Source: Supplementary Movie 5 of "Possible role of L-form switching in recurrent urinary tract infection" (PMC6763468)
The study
The authors collect urine from older patients with recurrent infections, isolate E. coli strains from it, and film how these bacteria respond to an antibiotic acting on the cell wall. They ask whether bacteria can exist in a cell-wall-deficient state (called L-form) and under what conditions.

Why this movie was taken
It shows patient isolate ST144, starting as walled, rod-shaped cells, in the presence of phosphomycin (0.4 mg/ml), which interferes with the synthesis of cell-wall precursors. The medium is non-osmoprotective (nutrient medium without the added sucrose and magnesium used for osmoprotection); a companion movie shows the same strain and drug on osmoprotective medium. Single panel, apparently phase contrast: no fluorescent marker, and bacteria look dark on a grey background. According to the methods, time-lapse cells sit on a thin agarose pad at 30 °C. The file has 67 frames; frame interval, total duration and scale are not stated for this movie, and no clock or scale bar is visible in the first and last frames.

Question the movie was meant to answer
What happens to the shape, growth, division and integrity of these cells over time with the drug and without osmoprotection?

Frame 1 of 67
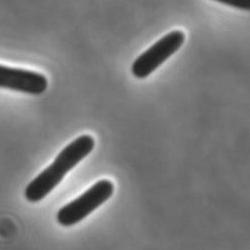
These are E. coli ST144 cells that still have working walls. Each cell's peptidoglycan, a thin mesh between inner and outer membranes, holds in turgor pressure and fixes the rod shape. To lengthen, the cell must cut this mesh and insert new precursors, along the sides through the MreB-guided machinery and at mid-cell through the FtsZ-organised divisome. Phosphomycin is known to block MurA, the first committed step of precursor synthesis. Existing wall is spared, but as stored precursors run out, cutting should outpace repair. Without sucrose and magnesium, a membrane escaping through a gap would face the full osmotic difference, so the experiment asks whether cells can survive losing the wall or simply burst.

At this point the drug has left no visible mark. The cells are straight, evenly wide rods with smooth round poles, and their uniformly dark, phase-dense bodies indicate that cytoplasm is retained and the envelope is intact. The longest complete cell narrows at its middle, so it was probably building a septum when filming began; its two halves are still joined. Its shorter neighbour and the separate rod show no clear constriction and are probably earlier in their cycle. That difference may matter, since septal sites are where wall cutting and synthesis concentrate.

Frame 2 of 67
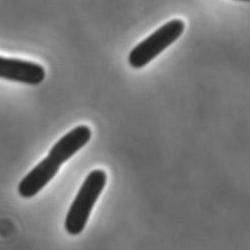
The cells are still growing as rods, so the wall machinery is probably still being supplied. Each complete rod is slightly longer, by very roughly 5–10%, at nearly unchanged width, with smooth sides and no bulge. Lengthening without widening suggests that the side wall is still being cut and filled in an orderly way, probably with lipid II and other precursors made before phosphomycin blocked MurA, or because the block is not yet complete. Turgor stretch alone is a weaker explanation, since it would be expected to widen the cells too.

In the longest cell the mid-cell waist is a little sharper, consistent with the divisome still building septal wall, though its halves remain joined. Its shorter neighbour has swung away and shows at most a faint one-sided dip, too slight to call a septum. The swing is probably passive pivoting as the pad settles. All cells remain phase-dense, so none has lysed.

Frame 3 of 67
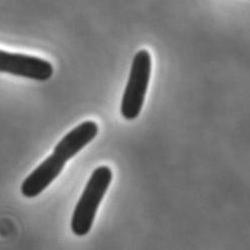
The cells are still elongating as rods, at about the pace of the previous interval, so wall building has not visibly failed. All three complete rods are again roughly 5–6% longer at nearly constant width, with rounded poles and no bulges. Similar growth in all three suggests that side-wall insertion still keeps up with cutting in each, whether or not it is dividing. Either precursors remain from before the MurA block, or the drug has not yet fully taken effect.

The longest cell keeps its waist, but its halves stay joined and the constriction has hardly deepened. One interval is too short to tell slow septation from a stalled divisome. The separate rod has pivoted steeply and slid toward the pair, probably because it is loosely held in the liquid under the pad, though swimming cannot be excluded. It now shows a shallow one-sided dip near mid-cell, which could be slight bending or early constriction. All cells stay phase-dense, so their envelopes still hold cytoplasm under turgor.

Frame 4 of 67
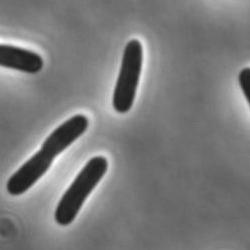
The cells keep elongating as rods, so side-wall synthesis still matches wall cutting. All three complete rods gain roughly another 5–7% in length at nearly constant width, with rounded poles and no bulges. Growth this steady over three intervals means their precursor supply has not yet visibly run short, despite the drug.

Division in the longest cell, by contrast, is not visibly advancing: its halves lengthen, but the waist is about as wide as before. Its divisome may be stalling, perhaps because septal synthesis is more sensitive to falling precursor supply than side-wall insertion. Ordinary slow septation remains possible. The separate rod and the shorter neighbour show only shallow one-sided dips, better explained by slight bending than by a septum.

Most cells move together, and another rod enters at the edge, so this is mainly drift of the field rather than swimming. The shorter neighbour also pivots toward alignment with the longest cell, probably passively. All cells remain phase-dense, with no sign of lysis.

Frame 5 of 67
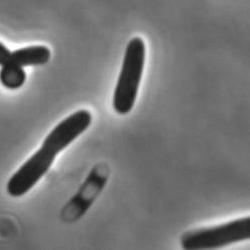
The walls are now failing, and the outcome differs between cells. The shorter neighbour has lysed within one interval: its phase-dense body has become a pale ghost with two dark bands, probably leftover condensed cytoplasm. The ghost keeps its rod outline, so most of the sacculus survives and a local breach probably released the contents. It is roughly 10% shorter than the living cell, as expected when an elastic wall loses turgor. Faint grey material beside it may be escaped cytoplasm.

At the edge, a rod is sharply bent around a round, still phase-dense bulge. Membrane is probably herniating through a wall gap there while the arms stay walled. Its full length was not visible before, so the gap's timing and whether it lies at mid-cell are uncertain.

The separate rod and the longest cell still elongate by about 4–5%, but each is now about 7% wider than in frame 1, from gains of only 1–3% per interval. Slow widening suggests that the wall is loosening under turgor before it breaks, although a small focus change could add to it. The longest cell's waist is no narrower, supporting stalled septation. Precursor depletion would explain all this, with cells reaching the critical point at different times.

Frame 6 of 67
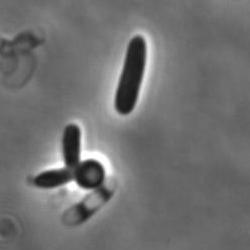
The longest cell's wall has given way at or very near its stalled waist, and turgor has driven cytoplasm out through the gap as a membrane-bound sphere. The arms have folded sharply about this point, as expected if the wall opened on one side. Each arm is shorter and thinner than the half it came from, so the bulge was probably filled mainly by existing cytoplasm rather than by growth. One arm's dense contents have withdrawn from the pole, leaving a faint empty cap. Failure here suggests that septal hydrolysis outran synthesis. The sphere remains phase-dense, so its membrane still holds; its paler centre may be a vacuole or simply an optical effect of a thick sphere.

The bent cell at the edge shows the likely sequel: its bulge has burst, leaving pale membrane remnants. Without osmoprotection, that escaped membrane lasted at most briefly.

The separate rod lengthens only about 3%, perhaps slowing, but stays intact. The partly seen rod has left the field, so its fate is unknown.

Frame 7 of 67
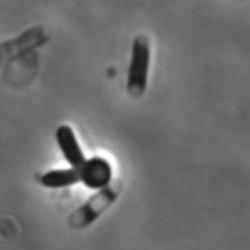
The separate rod has now lysed, so every rod followed in full from the start has lost its wall integrity. Its length falls by about 20% and it narrows slightly, as expected when a stretched sacculus loses turgor. Its poles have emptied while dense material stays in the middle; the much weaker phase contrast around it indicates lost contents rather than simple plasmolysis. A small round body beside it is probably expelled cytoplasm or a membrane vesicle, suggesting a local side breach. No large bulge appears, though a brief one between frames cannot be excluded.

The folded cell's sphere, by contrast, survives, dense and perhaps a few percent wider, while its arms close further around the open hinge. Its centre has darkened, favouring an optical effect or continued filling over a persistent vacuole. This survival weakens my suggestion that exposed membrane lasts only briefly. The edge cell's burst bulge still has a round, pale outline, so some envelope remained after its contents escaped.

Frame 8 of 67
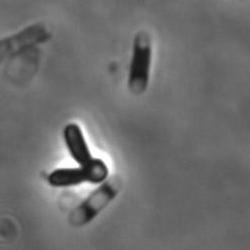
The folded cell's sphere has shrunk instead of bursting, so the exposed membrane can lose volume and still enclose dense cytoplasm. Its diameter falls by about 20%, which would nearly halve its volume if it stayed spherical. Some cytoplasm probably flowed back into the arms, which look slightly fuller, with the tapered end now blunter. This may not account for the whole loss. A brief leak followed by resealing, or solute release through mechanosensitive channels, could also contribute. The sphere's centre is pale again, which could mean a vacuole, thinner contents or a focus shift, so its darkening in the last frame was weak evidence.

The separate rod keeps its length while its dense core retreats by roughly a fifth from the emptying poles: its contents are still condensing or leaking inside a persisting sacculus. The small body beside it fades, probably losing contents. Next to the first lysed cell, the escaped material now has a round, pale outline, suggesting a membrane ghost, though focus may have made it clearer.

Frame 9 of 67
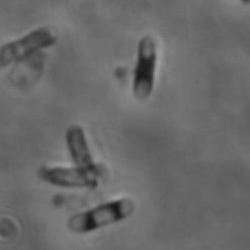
The folded cell has now lysed, so its wall-free sphere lasted only three frames (6 to 8). Its membrane ruptured within one interval: the sphere is gone, leaving faint fragments at the hinge, and both arms have lost their phase-dense contents. My remark in frame 7 that its survival weakened the idea of short-lived exposed membrane now looks premature. The shrinkage in frame 8 may have been a temporary relief of pressure, or an early leak.

The arms persist as a V of pale sacculi, so the surviving side wall still holds its shape. They do not visibly shorten, unlike the rods that lysed earlier, probably because their wall had already relaxed when it opened. They also keep no dense bands, consistent with cytoplasm draining through a wide hinge.

A small dark body nearby is probably expelled material. The neighbouring ghost has pivoted passively, perhaps pushed by the outflow, with its bands intact. The separate rod's ghost keeps its outline, but its dense core retreats by roughly another 15% as the pale poles extend inward, so its contents are still condensing or leaking.

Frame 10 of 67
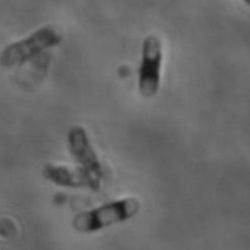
No cell regrows or reforms a sphere; what changes is how the dead envelopes settle after losing turgor. The folded cell's arms looked fairly smooth just after rupture but are now uneven. Dark residue gathers in patches, especially toward the free pole of one arm, while the part of that arm nearest the hinge has become pale and thin. Remaining cytoplasm and membrane are probably draining, clumping and collapsing inside the slack sacculus, although a slight tilt or focus change could exaggerate the unevenness. This qualifies my frame 9 view that the side wall holds its shape: the outline persists, but less regularly.

The separate rod's dense core shortens again, by very roughly 10–15%, while its pale poles remain enclosed, so its contents probably still condense or leak slowly. The two-banded ghost is essentially unchanged, suggesting that its residue has already stabilised. The edge cell's burst bulge keeps a faint outline. So far, no followed cell has become a lasting L-form.

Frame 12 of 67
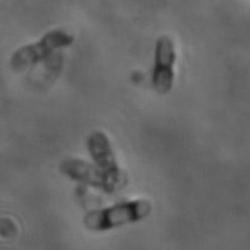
The separate rod has abruptly lost most of its remaining dense contents, so its death had two stages: partial emptying in frame 7, then this late collapse. Its core was still thick in frame 11, with edges curved inward. By frame 12 only a narrow cross-band and dark strips along the sides remain between two enlarged pale compartments. The rod outline barely shortens, as expected if turgor was already gone. The compartments were probably membrane-enclosed fluid pressing on the residual cytoplasm until its boundary gave way or it dispersed. This corrects my frame 10 picture of purely slow condensation or leakage, and complete lysis in frame 7 was probably too strong.

The two-banded ghost keeps its bands, so residue retention varies between cells. The folded cell's arms look more even, and a thin, round outline beside the hinge is probably a membrane remnant. Focus and tilt may contribute to both changes. No cell regrows.

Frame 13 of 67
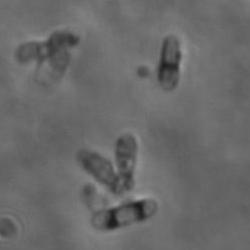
The dead envelopes shift and settle further, with no sign of growth. The folded cell's two empty arms swing together around their hinge by roughly 10–20°, closing only slightly, so the sacculus still joins them despite the rupture. Because both turn the same way after their contents have gone, this is probably passive pivoting in the liquid under the pad. The arm that looked thin and pale near the hinge now has a continuous outline, so its apparent collapse in frame 10 was probably partly tilt or focus. The round outline beside the hinge is no longer distinct; that membrane remnant may have dispersed, turned or left focus.

In the separate rod, the residue along the sides thins slightly while the cross-band persists, suggesting that the late collapse is nearly finished. The two-banded ghost keeps its length and bands, which fits stable residue without turgor. The edge cell's arms also shift around their junction, leaving a pale gap there, again probably passively.

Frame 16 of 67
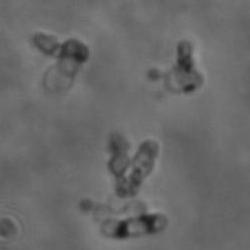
The dead cells' walls keep giving way, and membrane still sealed inside them escapes. In the separate rod, the half below the cross-band bulges, then opens within three frames into a thin-edged, pale vesicle nearly twice the rod's former width, carrying a dark residue clump. The other half stays rod-like but becomes narrower. Wall hydrolases probably remain active after death, weakening the sacculus until an enclosed compartment swells by taking up water. Mechanical tearing by an already swelling compartment is an alternative. This supports the fluid-filled compartments suggested in frame 12, but my frame 13 view that this collapse was nearly finished was wrong.

The edge cell's faint remnant also becomes a rounder, complete vesicle, although focus may help. The folded cell's arms swing together and become uneven, one gaining a waist, consistent with loss of wall support. The two-banded ghost largely keeps its rod form. Because the vesicles lack phase-dense cytoplasm, their expansion is more likely swelling than L-form growth.

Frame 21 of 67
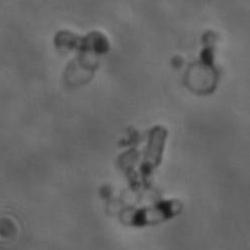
The dead envelopes are now taking shapes set by membrane more than by wall. In the separate rod, the irregular vesicle rounds into a smooth, pale sphere without clear further expansion, and its residue clump disperses or merges into the rim by frame 19. A sealed membrane that swelled and then reached its limit would behave this way; L-form growth should add volume and cytoplasm. The rod's other half also loses its even outline, leaving a small round end joined to the vesicle by a dense plug, probably compacted cytoplasm.

One arm of the edge cell rounds up within a single interval, suggesting that weakened wall there finally gave way. The folded cell fails unevenly: one arm frays at its free end, while the other keeps a rod-like outline beyond a residue-filled, narrowing neck. Faint vesicles near the hinge are probably shed membrane. The two-banded ghost stays rod-shaped, so postmortem wall breakdown differs between cells, perhaps through differences in hydrolase activity or existing damage.

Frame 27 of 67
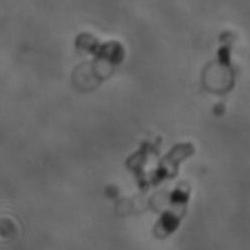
The last rod-like arm of the folded cell is now losing its shape, so wall breakdown is spreading to the parts that lasted longest. Its smooth outline gradually narrows and kinks beyond the dense neck, and in the final interval the arm swings outward. The other arm crumples into an irregular, residue-lined remnant. Continuing hydrolase activity in a sacculus that can no longer be repaired would explain this slow softening, though passive twisting may exaggerate it.

The two-banded ghost is softening too. It pivots abruptly from frame 22 to 23, then bows around the neighbouring vesicle into a shallow crescent. Across its central gap the wall line fades on the side facing the vesicle but stays clear on the outer side, so the sacculus has probably opened there, unless the vesicle hides it. One narrow, concave-edged band becomes a convex body about 40% larger in projected area, while the other grows no larger and the spacing is unchanged. Sealed cytoplasm may be relaxing or taking up water as the pale compartments lose pressure, but part of the change comes with the pivot, so a new viewing angle could contribute.

The separate rod's vesicle stays nearly constant in size with its plug in place, which weakens the case for L-form growth. A small dark body shifts around it yet stays close, perhaps held by a membrane tether. Beside the edge cell, the oval vesicle rounds up, as a relaxing or slightly swelling membrane would.

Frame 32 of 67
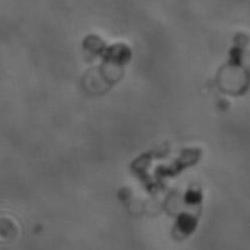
The folded cell's outer arm loses most of its remaining rod shape in a sudden step, so its wall did not simply soften gradually as I suggested at frame 27. Through frame 29 the arm still encloses a broad pale compartment beyond a compact residue clump. By frame 30 the clump has spread into a dark, crooked strand, the compartment beside it has narrowed, and only the free end still looks hollow; it then barely changes. Slow hydrolase damage probably weakened the sacculus until one region buckled or a membrane compartment inside it emptied. Twisting could add to the narrowing. The other arm's frayed end swings and blurs, probably moving passively out of focus.

The separate rod's vesicle keeps its size, and the small dark body wanders around it without leaving, which still fits a tether but does not prove one. The edge cell's vesicles persist. In the two-banded ghost, the larger dense body broadens by roughly another tenth with little further pivoting, so a change of viewing angle explains this less well than slow swelling or spreading of enclosed cytoplasm. It does not divide.

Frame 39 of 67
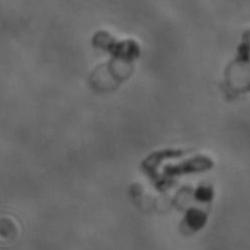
The remains are flexing rather than growing, and little new breakdown is visible. The folded cell's outer arm gradually straightens, and by frames 38 and 39 it has a smoother, tapering outline with its free end still hollow. A slack sacculus or membrane envelope could relax this way without rebuilding wall. My frame 32 reading therefore overstated the loss: part of that crookedness was probably reversible twisting. The other arm's frayed end blurs, sharpens and blurs again before appearing as a long thin strand, so it is probably a flexible remnant swinging through focus, not regrowing.

The faint vesicles beside the hinge stay clustered near the two-banded ghost, with a dark body at their far end, suggesting loose adhesion or membrane links. The ghost's two dense bodies keep their spacing; the larger broadens only about 5%, so its expansion has nearly stopped. The separate rod's vesicle shows no clear expansion where it can be seen, and the edge cell's paired vesicles persist. Sealed membrane thus outlasts lysis here, but nothing visible indicates a proliferating L-form.

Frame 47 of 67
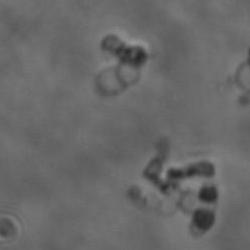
The dead envelopes keep flexing without rebuilding. The folded cell's frayed arm changes most: its outer strand, which lay beside the other arm, becomes short and indistinct, starts to curve away by frame 43, then swings well clear by frame 44 and stays there, blurred. The hollow part nearer the hinge turns much less, so the arm bends at a weak joint where little stiff wall probably remains. Fluid motion or release from light adhesion could cause the swing, and this supports a flexible remnant rather than regrowth.

The outer arm's tapered end becomes blunter from frame 42 and stays so, probably because the slack envelope relaxed or rolled; it does not clearly lengthen.

The dark body beside the faint vesicles shifts back and forth but remains at their end, consistent with a tether or loose adhesion. The edge cell's paired vesicles are essentially unchanged. The ghost's two dense bodies become about 5% broader and slightly paler, which fits slow dilution of enclosed cytoplasm but is small enough for a focus change. The separate rod's remains are leaving the field, so their fate can no longer be followed fully. Sealed membrane persists, but no visible body grows or divides as an L-form.

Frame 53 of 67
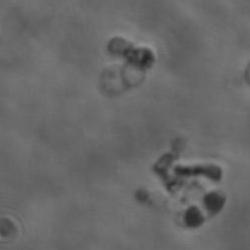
The two-banded ghost turns and shows how slack it has become. From about frame 50 it pivots by roughly 45° and its existing crescent becomes a little more pronounced, while a thin outline still spans the pale gap on the outer side only. As it turns, its two dense bodies change in opposite directions: one shrinks by about a quarter in projected area while the other grows by about a quarter and fills its end of the ghost, where a pale tip had remained. Their spacing stays the same. Two bodies changing oppositely during a turn fits irregular masses seen from a new side better than growth, and it means that part of the earlier enlargement may also have been viewing angle. The wall is probably too soft to hold a straight rod where no compacted residue supports it, perhaps through continuing hydrolase damage.

The vesicle beside it loses its clear round rim and becomes granular, so it may be crumpling or partly collapsing. The folded cell's outer arm looks more evenly dark and less hollow, perhaps from flattening or a focus change rather than refilling. The edge cell's larger vesicle shows a small dark spot, probably membrane debris, but neither vesicle of the pair grows or divides.

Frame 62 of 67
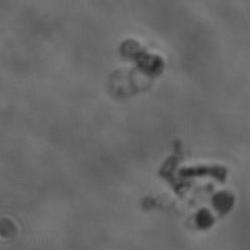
The dead envelopes have largely stopped breaking down, and none shows growth or repair. The two-banded ghost keeps its curve without clear further bending, and its dense bodies stay the same distance apart with the thin outline still bridging them. One becomes slightly broader and paler and the other slightly smaller, by less than about a tenth each, so neither enlarges as a growing cell would. Its softening therefore looks like a limited shift to a slack shape, rather than ongoing collapse. The vesicle beside it stays granular and does not regain a clear rim, which supports partial collapse.

In the edge cell's larger vesicle, the small dark spot jumps between sides from frame to frame. It is probably debris moving passively in a fluid interior, though a particle on the membrane would look similar. The small dark body and the frayed strand only wobble in and out of focus, still close to their neighbours.

The outer arm's free end again looks somewhat hollow, so its evenly dark appearance at frame 53 was probably a focus effect rather than flattening. The separate rod's remains have left the field.

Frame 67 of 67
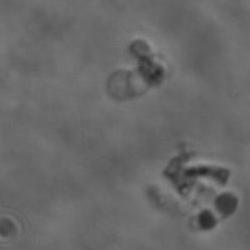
The remains stay mechanically loose but biologically inactive to the end: nothing grows, divides or rebuilds a rod. In the edge cell, the rounded arm and its dense neighbour turn together against the paired vesicles, mostly in the last interval, so a flexible membrane or wall junction probably still links them. The larger vesicle keeps its size, but its dark spot is no longer distinct from frame 65, having probably moved out of focus or dispersed. The frayed strand and the small dark body swing and blur again, while the two-banded ghost keeps its curve and spacing and its dense bodies keep their sizes.

Overall, each rod followed from the start elongated briefly, widened slightly, failed to divide and then lost envelope integrity. Without osmoprotection, both phase-dense wall-free bulges seen here burst: the edge cell's was present in a single frame and the longest cell's in three. That fits precursor depletion followed by osmotic rupture. Some membranes stay sealed or reseal, but no lasting L-form appears here; this small field cannot exclude rare survivors, or test whether the persistent dense bodies are viable.

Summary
*E. coli* holds in turgor with a peptidoglycan wall that it must cut and refill to grow. Phosphomycin is known to block MurA, which starts precursor synthesis, so cutting should eventually outrun repair. Times are frame numbers because the interval is unknown. In frames 1–4 the rods elongated by about 5–8% per frame, probably on remaining precursors, and widened by only about 4% in all; septation in the longest cell stalled. From frame 5 their envelopes failed. The shorter neighbour emptied into a two-banded ghost, and a rod at the edge bulged (5) and then burst by frame 6. The longest cell opened at its waist in frame 6 and extruded a phase-dense sphere, which lost about half its volume in frame 8 and burst by frame 9. The separate rod grew by about a quarter in length and a tenth in width by frame 6, partly emptied in frame 7, lost its core steadily and collapsed by frame 12. Afterwards the remaining walls softened: the separate rod released a pale vesicle (frames 14–21), and the two-banded ghost bowed (about 23–27) and later turned (50–53). No rod reformed.

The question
The movie answers this clearly for the few cells followed, but only partly for the strain. With the drug and without osmoprotection, rods kept their shape and grew briefly (1–4), none divided, and all three followed in full lost integrity (5–9). Shape failed as a local bulge at or near the stalled waist (6), or as emptying inside a persisting outline (5, 7). The two phase-dense wall-free bulges lasted one frame (5) and three frames (6–8). The movie's caption calls this switching to the L-form state; in this field the switch is only transient, and no body proliferated through frame 67. In the osmoprotected companion movie of the same strain and drug, deformed phase-dense bodies enlarge and are still present at frame 160, which supports an osmotic cause, although its frame interval is also unknown. In other work, β-lactam bulges on *E. coli* lasted about 3 minutes without osmotic support and tens of minutes with it (PMC8372035), and *E. coli* L-forms lysed in low magnesium (PMC7991099). The field is small, one rod left it with unknown fate, and there is no drug-free comparison here, so rare survivors remain possible.

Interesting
1. The longest cell broke at or near its stalled waist (4–6). Septal synthesis may fail first while septal hydrolases keep cutting. Confidence is low to moderate: it is one cell, and in the osmoprotected companion movie a constricted cell bulged first from one half, away from its waist. Labelling FtsZ and new wall, then deleting amidases or blocking division, would test it.

2. The first ghost's two dense bands became rounded bodies. One grew by about 40% in projected area over frames 21–27 and by about three-quarters by frame 49, becoming paler, as sealed cytoplasm taking up water might. When the ghost turned (50–53), that body shrank by a quarter while the other grew by a quarter, so viewing angle explains part of it; viability is unknown. Membrane, DNA and membrane-potential dyes with three-dimensional imaging would help, as would moving the cells to drug-free, osmoprotective medium.

3. The separate rod's dense core collapsed some frames after its first emptying, then a pale vesicle escaped, rounded to about one and a half times the living rod's width and stayed constant (12–38). This suggests membrane resealing and continued wall breakdown after death. The sequence is clear, the mechanism a guess. Hydrolase mutants and fluorescent labels for wall and both membranes would test it.

